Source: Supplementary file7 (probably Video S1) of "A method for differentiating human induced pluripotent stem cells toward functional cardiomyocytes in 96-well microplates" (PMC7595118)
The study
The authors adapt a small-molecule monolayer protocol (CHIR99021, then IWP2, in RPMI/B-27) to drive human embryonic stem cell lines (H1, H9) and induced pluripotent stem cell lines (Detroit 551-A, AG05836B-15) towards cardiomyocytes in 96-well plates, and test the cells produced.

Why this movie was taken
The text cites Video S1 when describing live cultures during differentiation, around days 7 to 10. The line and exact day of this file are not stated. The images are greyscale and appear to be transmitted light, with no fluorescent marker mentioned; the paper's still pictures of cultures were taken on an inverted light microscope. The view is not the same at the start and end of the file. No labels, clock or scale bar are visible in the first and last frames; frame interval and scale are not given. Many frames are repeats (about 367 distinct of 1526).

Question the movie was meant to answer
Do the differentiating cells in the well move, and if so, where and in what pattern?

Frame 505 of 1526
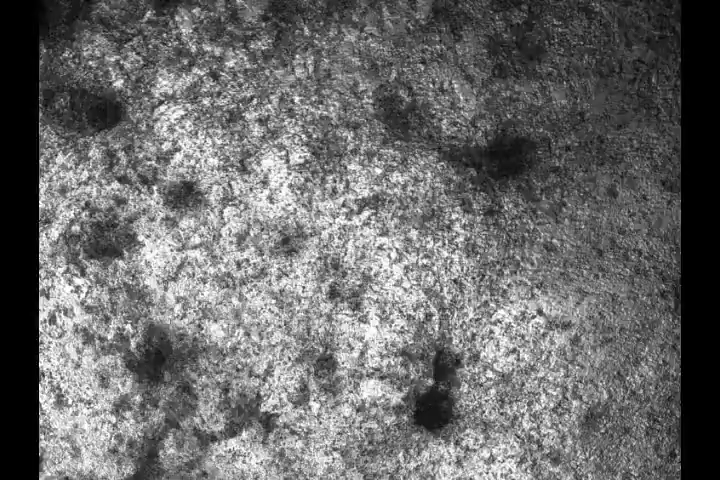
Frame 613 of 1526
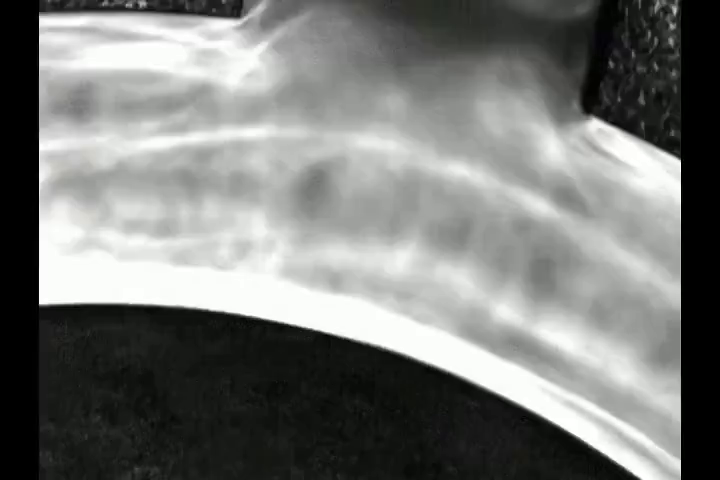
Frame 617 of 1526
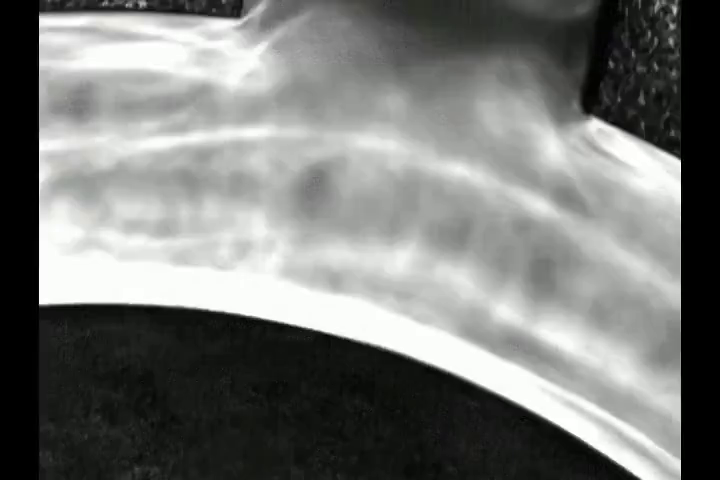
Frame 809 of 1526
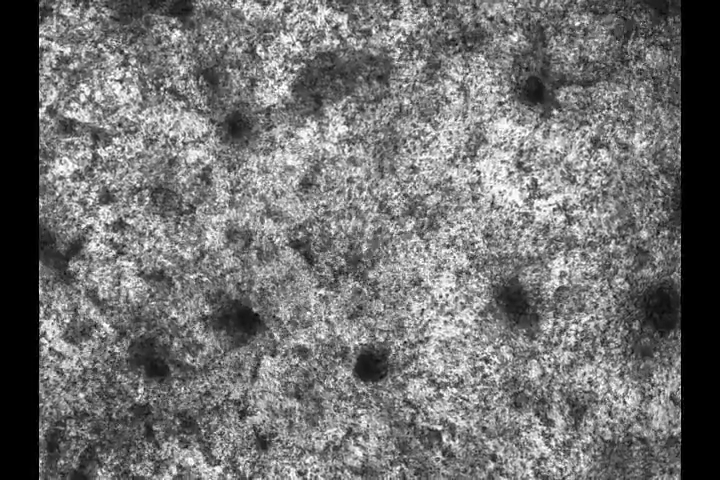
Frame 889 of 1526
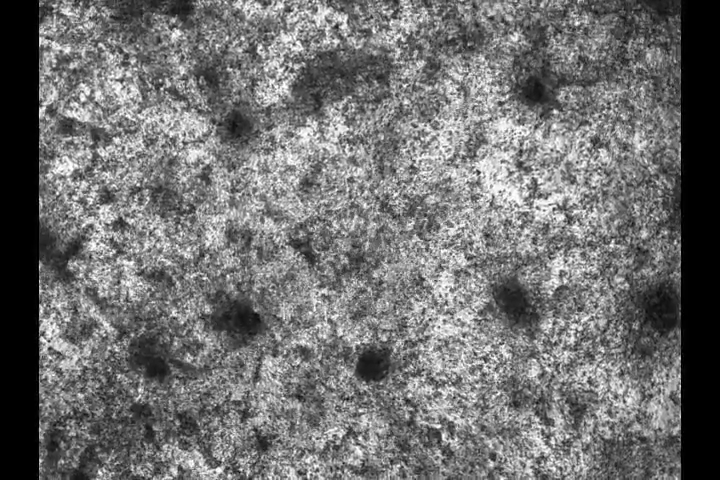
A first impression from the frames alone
Shortening takes most of a beat cycle, or a whole one, to cross a small part of one well. Seen: within a still view, the paired clump, the layer and the rounded clumps peak at different moments in a fixed order. The lag across the field is about 8-15 frames in the third well and about a whole ~20-frame cycle in the second. Established: well-coupled stem-cell-derived cardiomyocyte sheets conduct at centimetres per second, so a few millimetres should be crossed in a small fraction of a beat. Inference: young, weakly coupled cells may conduct very slowly. Alternatively, a wave may circle around an unexcitable obstacle in the well, since activation that spans the whole cycle is a mark of re-entry. Passive pulling by neighbours could also delay the visible peak of motion.

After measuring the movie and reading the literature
Young heart-cell sheets pass slow contraction waves
In two culture wells where stem cells are turning into heart muscle, each beat is not a single twitch but a wave of shortening that needs almost a whole beat to travel about 1.7 mm; why it is so slow was not tested.

Newly formed human heart cells in two of these wells do not shorten together. Each beat crosses the layer as a wave that needs nearly a full beat to travel about 1.7 mm. What could not be tested comes first: there is no clock, no electrical or calcium signal and no pacing, so the cause is inferred.

I followed tissue motion by optical flow and timed local shortening, which separates contracting from being pushed. In the second well a band enters from the shaded right and sweeps left: 17.4 frames, 0.85 of a 20.4-frame cycle, over 496 pixels. In the third it runs left to right: 18.2 frames, 0.92 cycle, over 480 pixels. My first per-beat test was circular, so I repeated it with a shared window and no assumed lag. Every step ran forward in 3 of 4 beats in the second well and 8 of 9 in the third, 50 of 52 steps overall; shuffled data gave about half. One middle step in the second well sometimes stalls, so speed is uneven. The third well's lag is larger than the first reader said.

Synchronous beating is rejected in 6 of 6 views, against surrogates carrying the real noise. Drift is sub-pixel. Passive drag should shrink the motion to under 1% at these lags; it does not shrink. Aliasing of a much faster beat cannot be wholly excluded.

The well wall gives radius about 930 pixels, so a pixel is about 3.4 micrometres in a standard well. The wavelength is about 2 mm and, for 45-180 beats per minute, speed is about 0.13-0.6 cm/s. Comparable sheets run at 3.5 cm/s at day 18 and 19-20 cm/s in older 96-well layers. Slower when younger is the expected trend. But connexin43 is already stained in some cells at days 10-12, so missing gap junctions need not be the reason.

Re-entry is weaker than it first looked. The second well shows no stable rotation point. The third has one, but its phase jumps, especially in the second half, and the innermost ring loses the winding; block beside a left-edge source fits as well. A view of the fourth well is the better candidate, winding once at all four radii in both halves, though its strain is patchy. A lag near one cycle does not by itself show re-entry.

The paper reports only that areas beat. Slow conduction and circulating waves in cardiac cultures are known. This is a new case of a known kind; whole-well calcium maps at 100 frames per second would test it.

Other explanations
1. Re-entry (can coexist with slow conduction). Decisive tests (whole-well map, pacing reset) could not be run. Second well: 0 stable singularities, so no support there. Third well, about 30%: one singularity near pixel (288,104), winding -1 in 200/200, 196/200 and 148/200 bootstraps at 80, 64 and 48 px. Against: at 32 px the second half gives 0; in that half two steps carry 0.52-0.83 cycle, i.e. a jump as across a line of block; the position moves between halves; a spot of shortening at the left edge precedes the front. Fourth well, first view, outside the reader's frames, about 40%: near (256,88), winding +1 at all four radii in both halves, with small steps, 193-199 of 200 bootstraps. Against: patchy strain with 3-4 other singularities in the view, which passive stretch can also create; only about 5 beats.
2. Passive pulling by neighbours, about 6% as main cause. An elastic follower would be in phase or antiphase, which 6 of 6 views reject. A drag-limited (diffusive) follower should fall to 0.003-0.005 of its amplitude at these lags; it does not fall. This is a simple formula, not a full mechanical model.
3. Repeated or dropped frames, rolling shutter, about 3%: all regions share the time stamp, and row readout cannot give opposite horizontal directions in two wells.
4. Aliasing of a faster beat, about 5%: not excluded, because the clock is unknown; it needs more than about 3 Hz at ordinary playback.
5. Drift, under 1%.

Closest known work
Nearest: PMC5339708 (opened, passages): hESC-cardiomyocyte monolayers on MEA, about 35 mm/s at day 18 rising to 120 mm/s at day 28. Same cell class, same slow-when-young trend. Differs: older, electrical, roughly ten times faster. What is left as new is only an apparent near-full-beat transit over 1.7 mm, seen as shortening, in two undisturbed 96-wells at probably days 7-10.
- PMC7210299 (opened): activation maps at days 10, 12 and 15 after replating differentiating iPSC-cardiomyocytes; singular points and wavebreaks in heterogeneous samples. Closest in age; replated, dye-mapped. No velocity value seen in what I read, so it may already cover these speeds.
- PMC5570338 (opened): 19-20 cm/s in single 96-wells; commercial cells, paced, days 14-20.
- PMC7511828 (opened): excitation spreads one way while contraction starts at several sites; a caution for this reading.
- PMC7070090 (opened): spontaneous circulating waves in engineered iPSC rings.
- PMC4452796 (opened): spontaneous re-entry in neonatal rat layers, local delays 0.15-0.66 s/cm (about 1.5-6.7 cm/s).
- PMC5509676 (abstract only): induced rotors in hESC atrial sheets.

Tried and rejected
- The a check per-beat monotone test: circular (windows centred on predicted times), replaced by a check.
- Displacement alone as timing: half-cycle sign ambiguity; shortening used instead.
- Other flow radii and a single reference frame: no material change in the second, third and fourth wells.
- Counting every singularity as a rotor: many lie in low-amplitude patches and move or vanish with smoothing.
- Directions in the first and fifth wells: weaker fits (median strain R2 0.49 and 0.39), not relied on.
- Second well, earlier view (430-478): 13 samples, leftward mean direction, suggestive only.
- A speed in mm/s as a measurement: the clock is unknown.

